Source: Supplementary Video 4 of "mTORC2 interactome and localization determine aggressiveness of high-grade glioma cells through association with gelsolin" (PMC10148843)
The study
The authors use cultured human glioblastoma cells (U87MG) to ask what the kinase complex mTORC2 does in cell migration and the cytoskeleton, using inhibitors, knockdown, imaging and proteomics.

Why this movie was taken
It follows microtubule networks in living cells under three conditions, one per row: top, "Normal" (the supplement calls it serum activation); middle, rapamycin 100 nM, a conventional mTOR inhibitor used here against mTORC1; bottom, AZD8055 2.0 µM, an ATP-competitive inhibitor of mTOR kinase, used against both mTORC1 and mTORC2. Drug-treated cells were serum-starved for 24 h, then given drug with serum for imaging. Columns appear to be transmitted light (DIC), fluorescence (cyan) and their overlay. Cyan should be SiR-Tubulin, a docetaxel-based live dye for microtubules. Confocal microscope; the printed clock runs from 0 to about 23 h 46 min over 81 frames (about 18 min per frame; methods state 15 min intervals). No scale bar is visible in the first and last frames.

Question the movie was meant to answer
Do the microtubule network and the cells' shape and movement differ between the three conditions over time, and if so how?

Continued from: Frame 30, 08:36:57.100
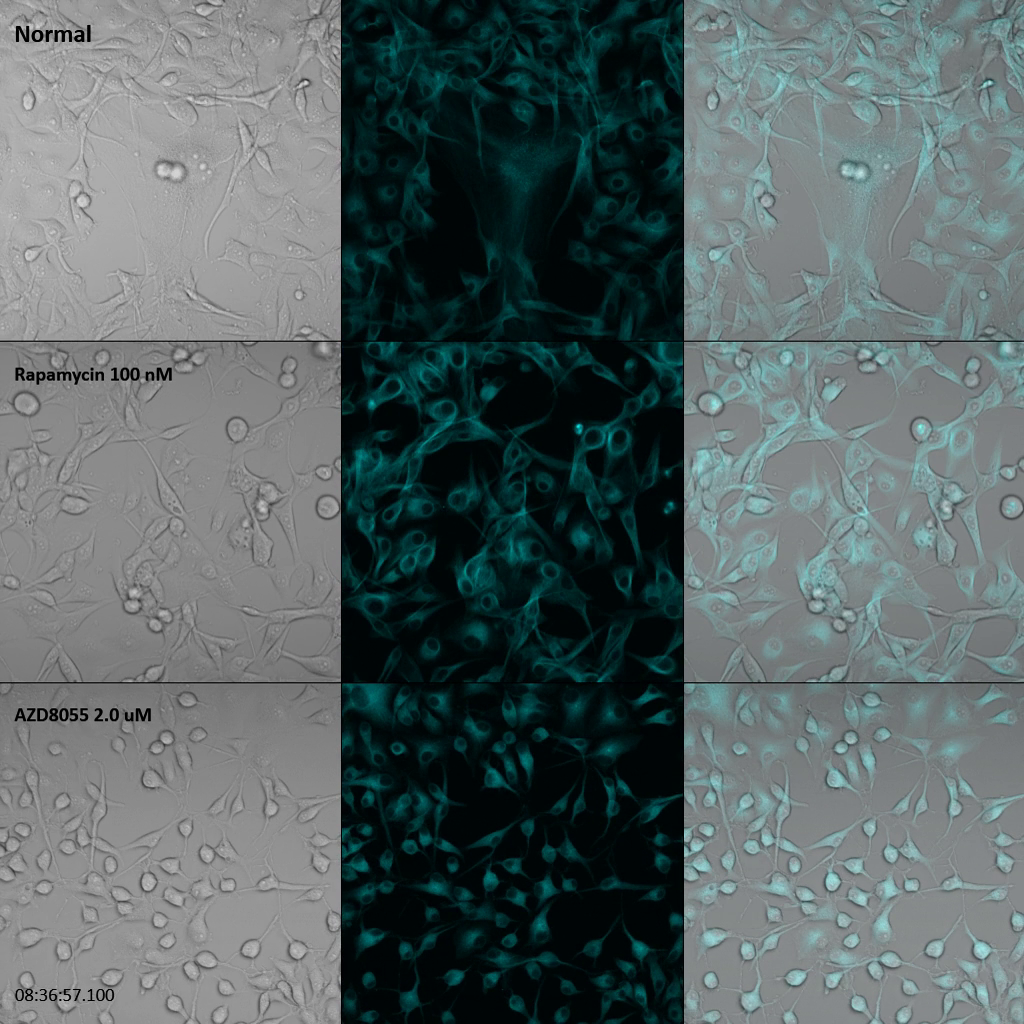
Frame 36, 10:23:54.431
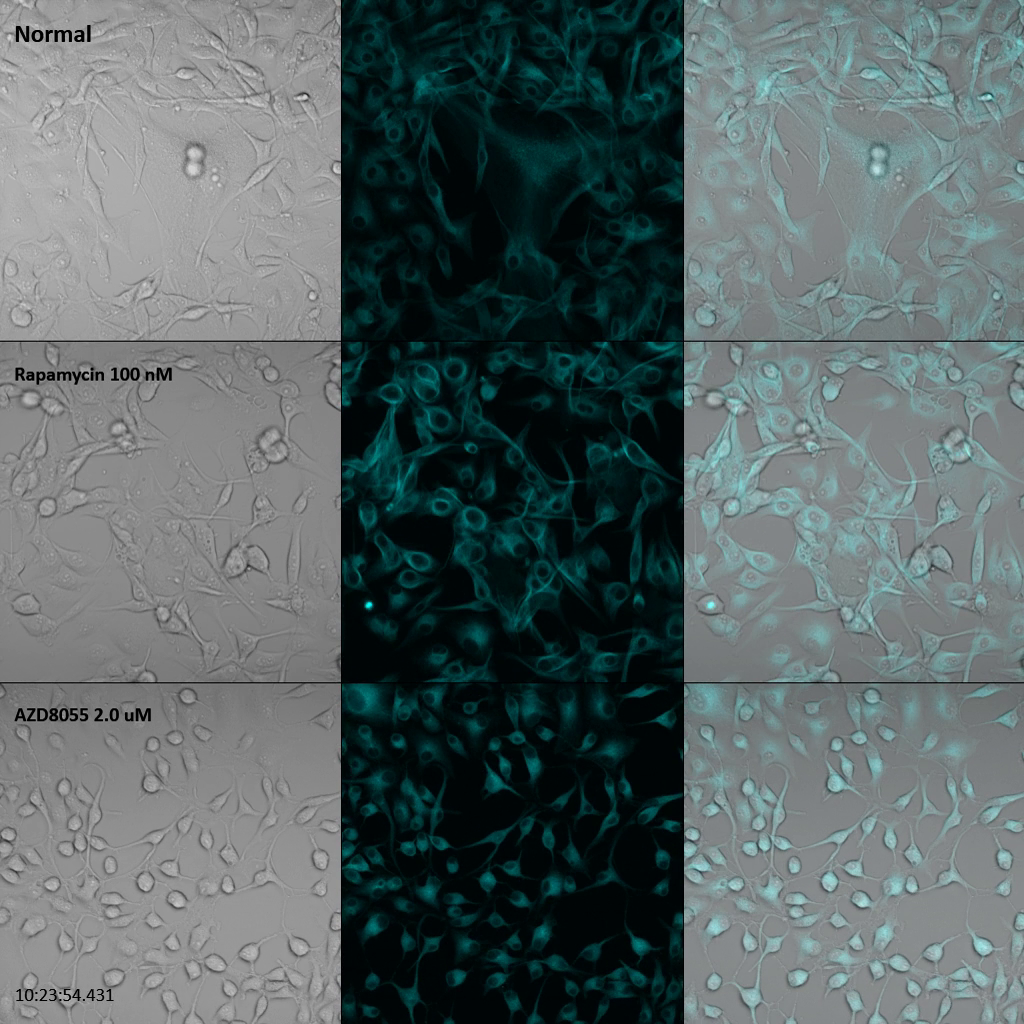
Serum-activated cells complete a division cycle of attachment and release very quickly. Below the giant cell's left side, a cell rounds by 09:12, is a pair by 09:30 and has flattened by 09:48, so adhesions and protrusions are rebuilt within about 18 minutes. Another spindle above the giant cell resolves by 09:30. An elongated cell extends into the gap beside the giant cell, whose funnel-shaped array persists. The round doublet pivots about a quarter-turn on it, supporting loose attachment.

Rapamycin-treated cells also leave mitosis and regroup. The right-hand cell's foci separate and fade by 09:30, probably at division, and the far-edge spindle is gone by the end. The left cluster draws its microtubules into a converging fan that includes a wedge of cytoplasm with several nuclei, probably one multinucleate cell pulled toward the rounded cells at its tip, while an intense focus newly appears in a lower-left cell, possibly a spindle.

AZD8055-treated cells show no clear new spindle, though this is too short to establish fewer divisions. Their compact bodies shift little, with modest process remodelling and one cell broadening into a triangle.

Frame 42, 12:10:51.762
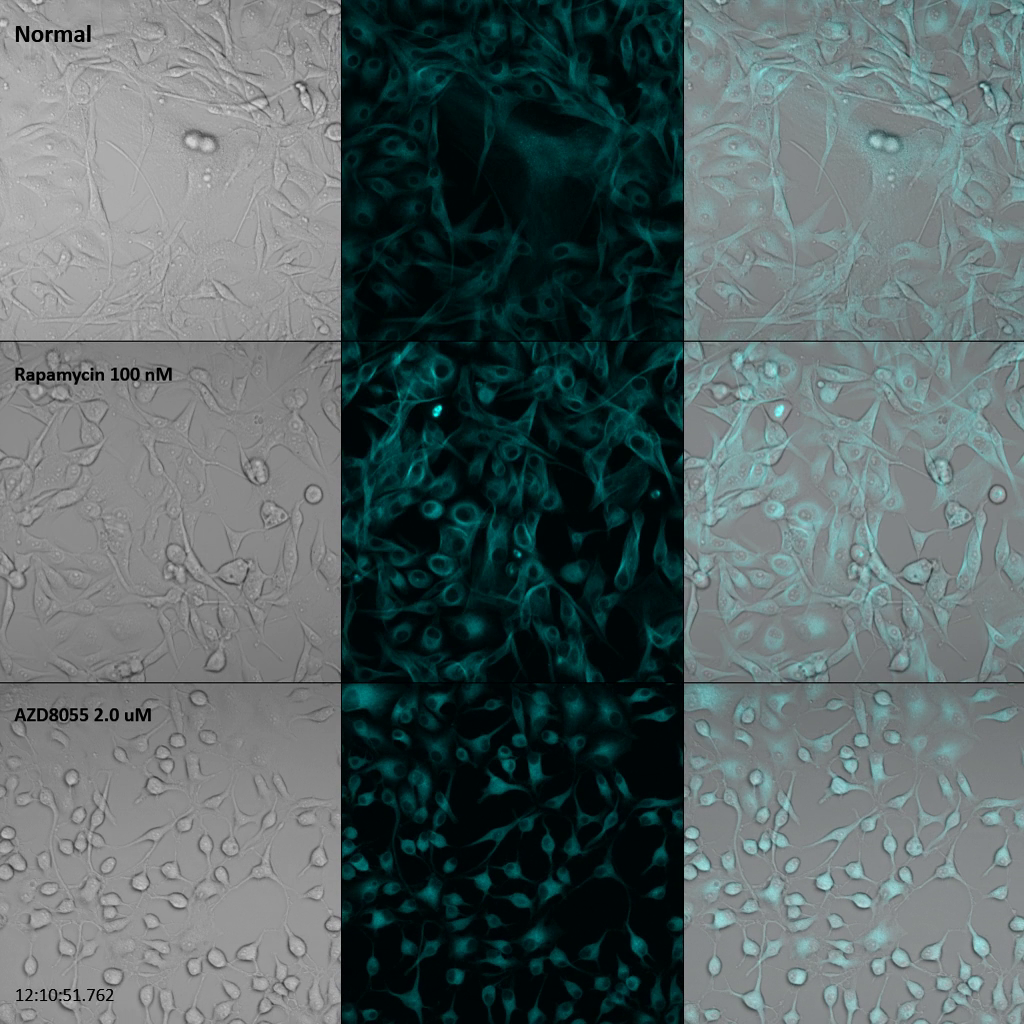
Rapamycin-treated cells keep running complete mitoses. The intense focus in the lower-left cell is now confirmed as a spindle: it becomes paired foci by 10:41, and these weaken and are gone by 11:17, probably as the cell exits mitosis. At the tip of the left fan, another cell holds a spindle from 10:41 until about 11:53 and is then a round pair, while a neighbour has brightened into a compact, then elongated, spindle mass. The fan broadens into a sheet with a row of nuclei at its base, so much of it belongs to one multinucleate cell, perhaps the product of failed divisions, as slender neighbours loosen around it. Beside the opening gap, two cells have filled with large vacuoles yet stay attached, possibly autophagic or degenerating; SiR-Tubulin cannot tell which.

Serum-activated cells also regroup. Cells leave the giant cell's base while its SiR-Tubulin stem dims and a dark gap opens near its upper edge, through microtubule redistribution or a focus change. The doublet turns another quarter on top of it without spreading.

Most AZD8055-treated bodies still hold position. One arched process shortens beside a tapered body, and the triangular cell stays broad, so microtubule-filled extensions remodel with little travel. No clear spindle appears among them.

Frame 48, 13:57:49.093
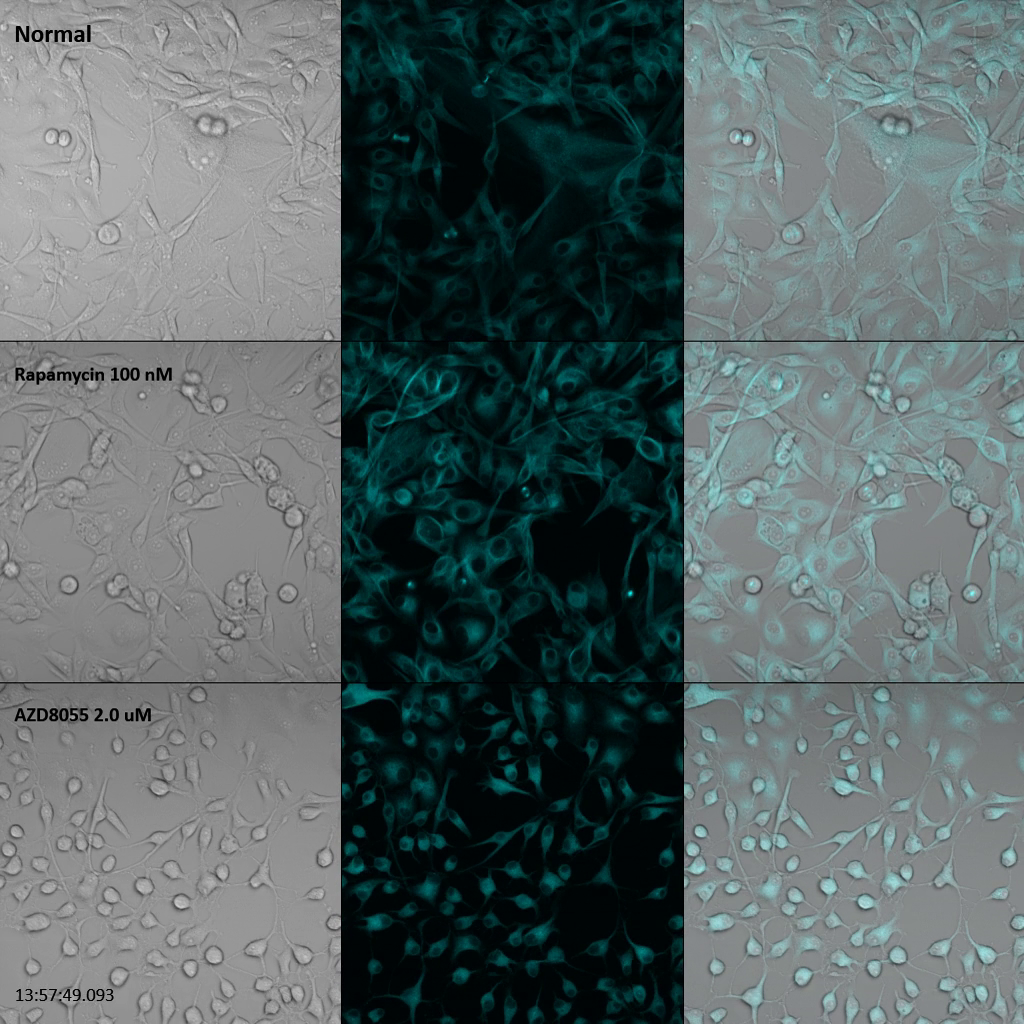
The giant serum-activated cell now commits to one side: its SiR-Tubulin stem disappears, the dark gap at its upper edge closes by about 13:22, and its microtubules form a wedge converging on the right, with the cell body at the broad end. That probably reflects rear release and repolarisation, and the round doublet shifts with the cell body, again suggesting it rests on top. Nearby cells keep dividing: one beside the long thin cell rounds by 13:40 and is a pair 18 minutes later, a bright microtubule band lying between the daughters, while another below carries new spindle foci.

Rapamycin-treated cells pull apart around a widening gap, drawing out long processes at its edge. Beside the multinucleate cell, the elongated spindle breaks into several lobes, and by 13:22, about 90 minutes after it appeared, the cell is three small round bodies, consistent with a tripolar division. In other cells, taxanes promote multipolar spindles [PMC10602348], so the dye could contribute. A rounded cell at lower left keeps a focus for about 70 minutes, perhaps a slow mitosis. An isolated round cell has a new intense focus.

AZD8055-treated bodies still barely travel and show no clear spindle, though the triangular cell narrows to a wedge.

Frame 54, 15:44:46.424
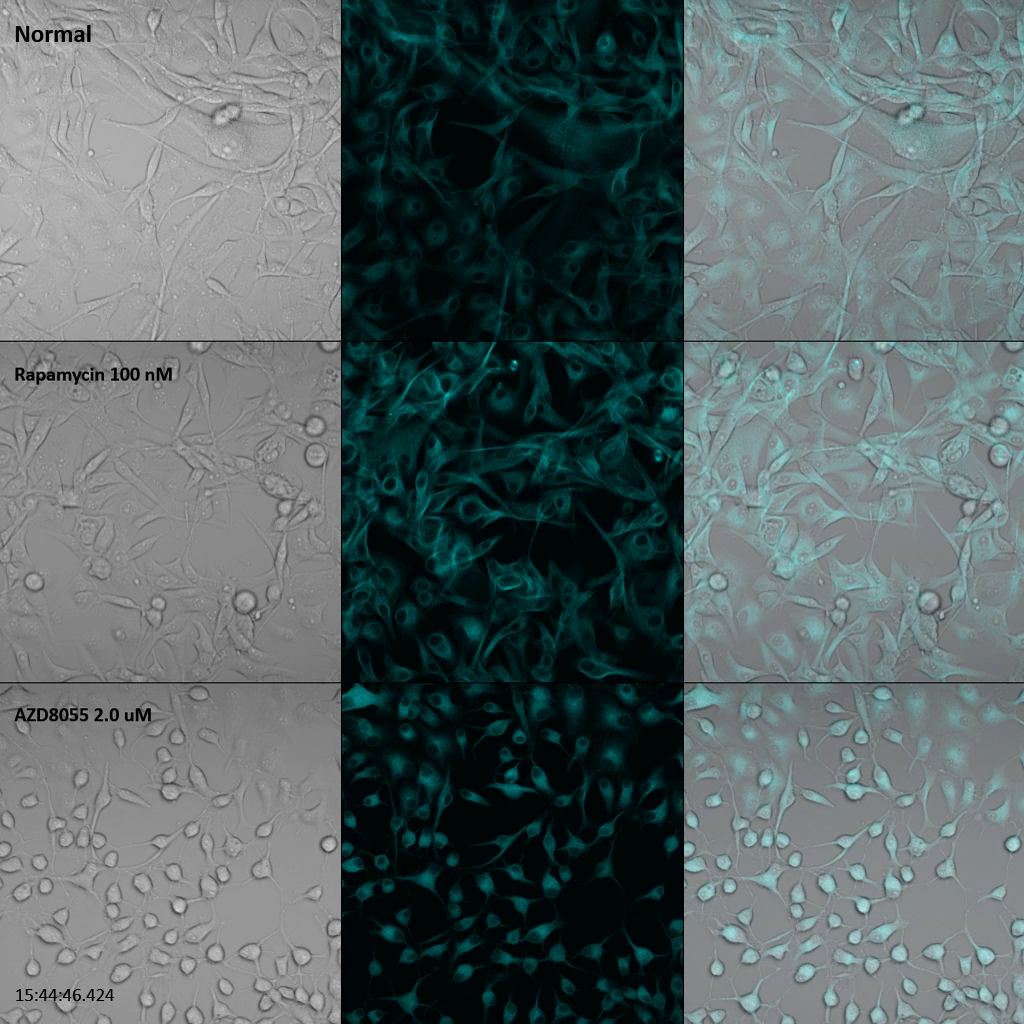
Rapamycin-treated cells now close much of the gap they had opened. Elongated cells extend microtubule-rich processes across its upper side and regroup along them, so protrusion and adhesion still support collective movement without full mTORC1 activity. Their mitoses also finish: the slow cell at lower left pinches in two by about 14:15 and is a pair at 14:33, confirming a prolonged mitosis rather than an arrest. Near the top, another cell holds a spindle focus from 14:51, with a second focus visible by the end, and two large round cells sit at the right edge, one with paired foci.

Serum-activated daughters beside the long thin cell are no longer round by 15:09, probably having respread. The giant cell broadens from a wedge into a lens-like sheet bordered by elongated neighbours, so its earlier rightward commitment was temporary.

AZD8055-treated bodies stay compact and nearly in place, with no clear spindle. One cell on the left turns more star-shaped, again uncoupling microtubule-filled extension from travel.

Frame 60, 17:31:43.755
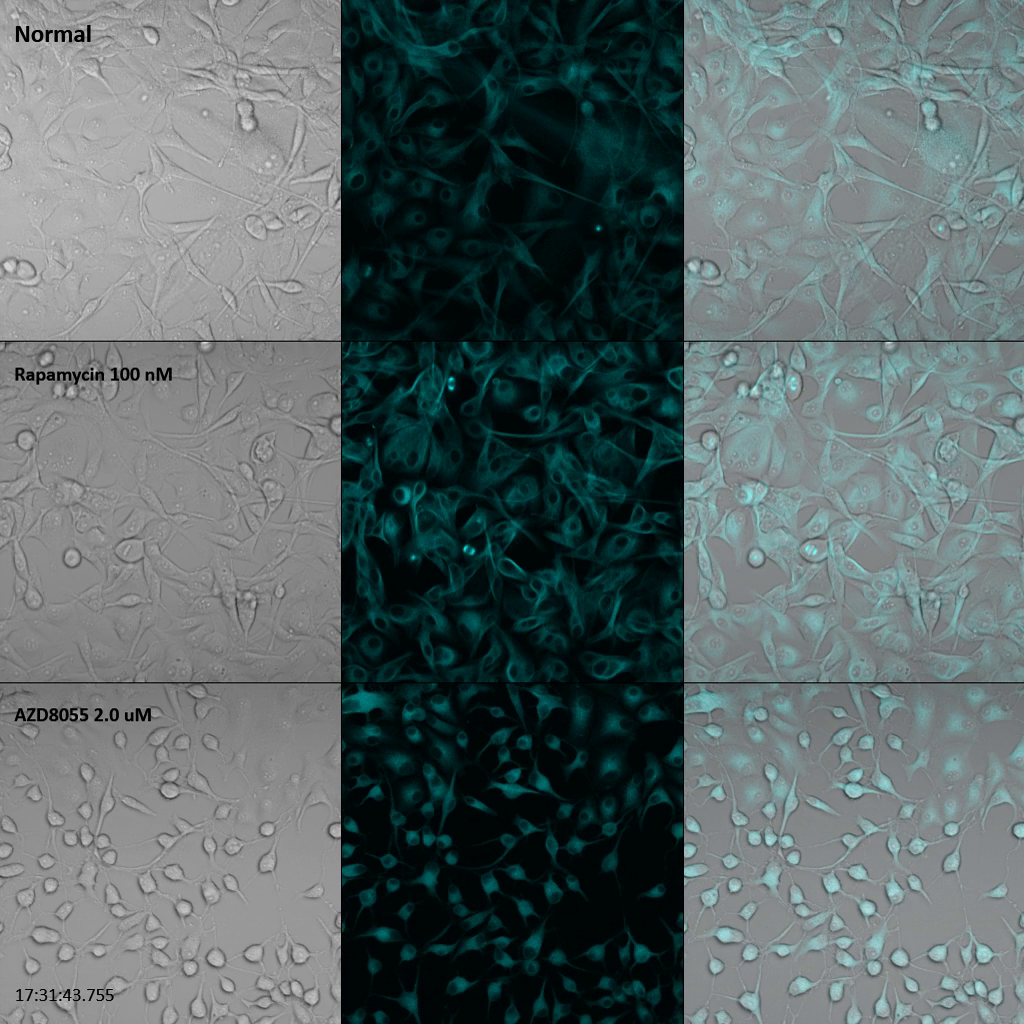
Rapamycin-treated cells enter mitosis in a small wave, so the cell cycle still advances this late into mTORC1 inhibition. A central cell gathers SiR-Tubulin into a focus at about 16:38; by 17:31 it is a clear bipolar spindle with a gap where a metaphase plate would sit, not yet divided after roughly 50 minutes. A second spindle forms near the top by 17:13, and a round cell at left carries a new focus. The earlier top foci disappear, probably through mitotic exit. Meanwhile, interphase cells spread into much of the lower central gap, so migration continues beside division.

Among serum-activated cells, the giant cell gives up its lens-like sheet. Its vacuoles shift right and its microtubules shrink to a dim patch, suggesting renewed retraction, although defocus could contribute; the doublet moves with it. A spindle-bearing cell rounds by 16:02 near the top edge and leaves that state within about an hour, while a round pair appears at the left edge.

AZD8055-treated bodies remain compact without distinct spindles, and thin processes remodel modestly. The continuing lack suggests fewer mitotic entries than earlier, though cell counts would be needed.

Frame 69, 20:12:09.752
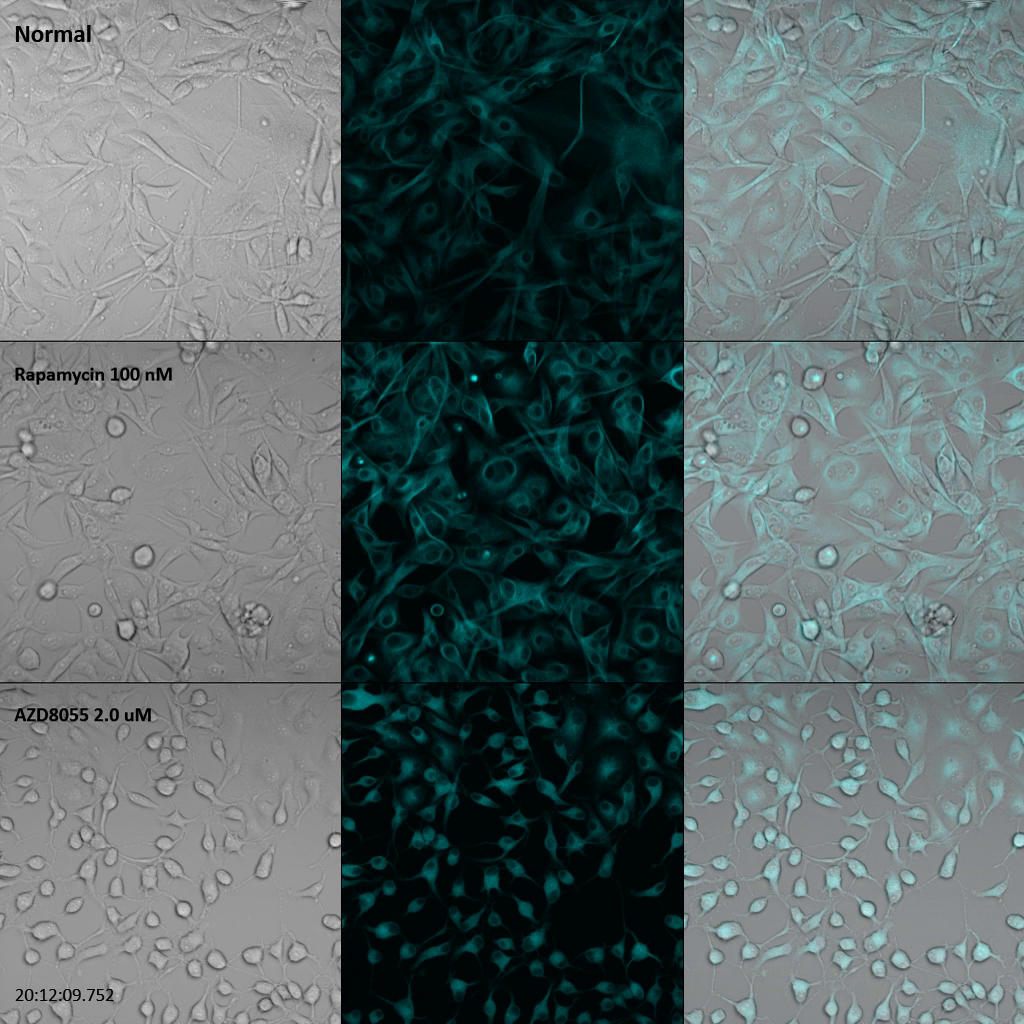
Rapamycin-treated cells still enter mitosis, but not all leave it equally fast. The central spindle cell splits by 17:49, its daughters still carrying weaker foci that are gone by 18:25. A neighbour gains an intense focus at 17:49, rounds, and still carries a dimmer one more than two hours later, undivided. This suggests delay or arrest, perhaps from a faulty spindle, with SiR-Tubulin's taxane action a possible contributor. Other rounded cells carry foci near the top and at left, while a coarsely granular cell lower down may be dying. Interphase neighbours draw into elongated strands, reopening gaps.

The serum-activated doublet is finally shed: it reaches the bundle bordering the giant cell by about 18:07 and comes apart, one member shrinking away by 18:43 and the other staying round at the edge before it too shrinks and is lost by 20:12. That supports loose attachment and hints that these cells were not healthy. From about 18:07 a long microtubule-rich process spans the giant cell's open area, probably held taut between attachments, as the giant cell's own array stays diffuse. Cells at the left edge respread by about 19:18.

AZD8055-treated bodies remain mostly compact, with small shifts, process remodelling and no clear spindle. A few broad, flat cells at upper right keep radiating microtubules, so poor spreading is common but not universal.

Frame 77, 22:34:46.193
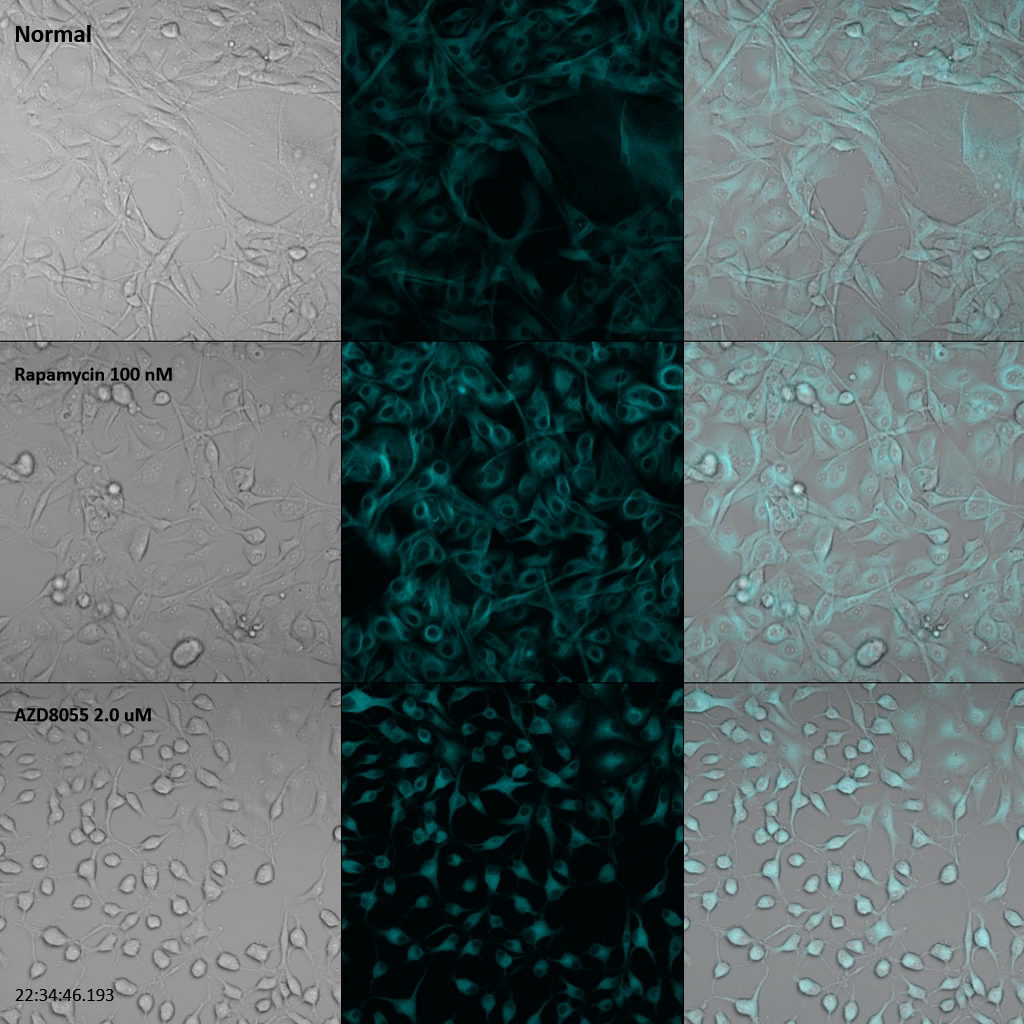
AZD8055-treated cells can still complete mitosis late in treatment. After hours without a clear spindle, one cell near the top rounds by about 21:23, carries a spindle at 21:41 and is two daughters by 22:17, which are already tapered with short points. They are no more compact than their undivided neighbours, so small bodies look like the usual interphase state here rather than only a failure after division. Mitotic entry is rare, not abolished. Most bodies still barely travel, although several near the lower right elongate along long processes.

The rapamycin-treated cell suspected of arrest pinches in two by about 20:30, so its mitosis was prolonged rather than blocked. The lobes then overlap and flatten as one dome-shaped body, so cytokinesis may have failed, or one daughter may hide the other. Near the top, a focus persists or recurs until 21:41, then dims. The coarsely granular cell has shrunk to small fragments, strengthening the case for death, while interphase neighbours regroup into a dense polygonal sheet with a gap at left.

Serum-activated cells pull their crowded sheet into aligned bundles, reshaping a small, changing central gap into a clean oval by 21:23. Long, microtubule-rich cells border it, suggesting shared tension. Beside them, the giant cell's diffuse array becomes a broad sheet with a sharp edge, probably through renewed spreading.

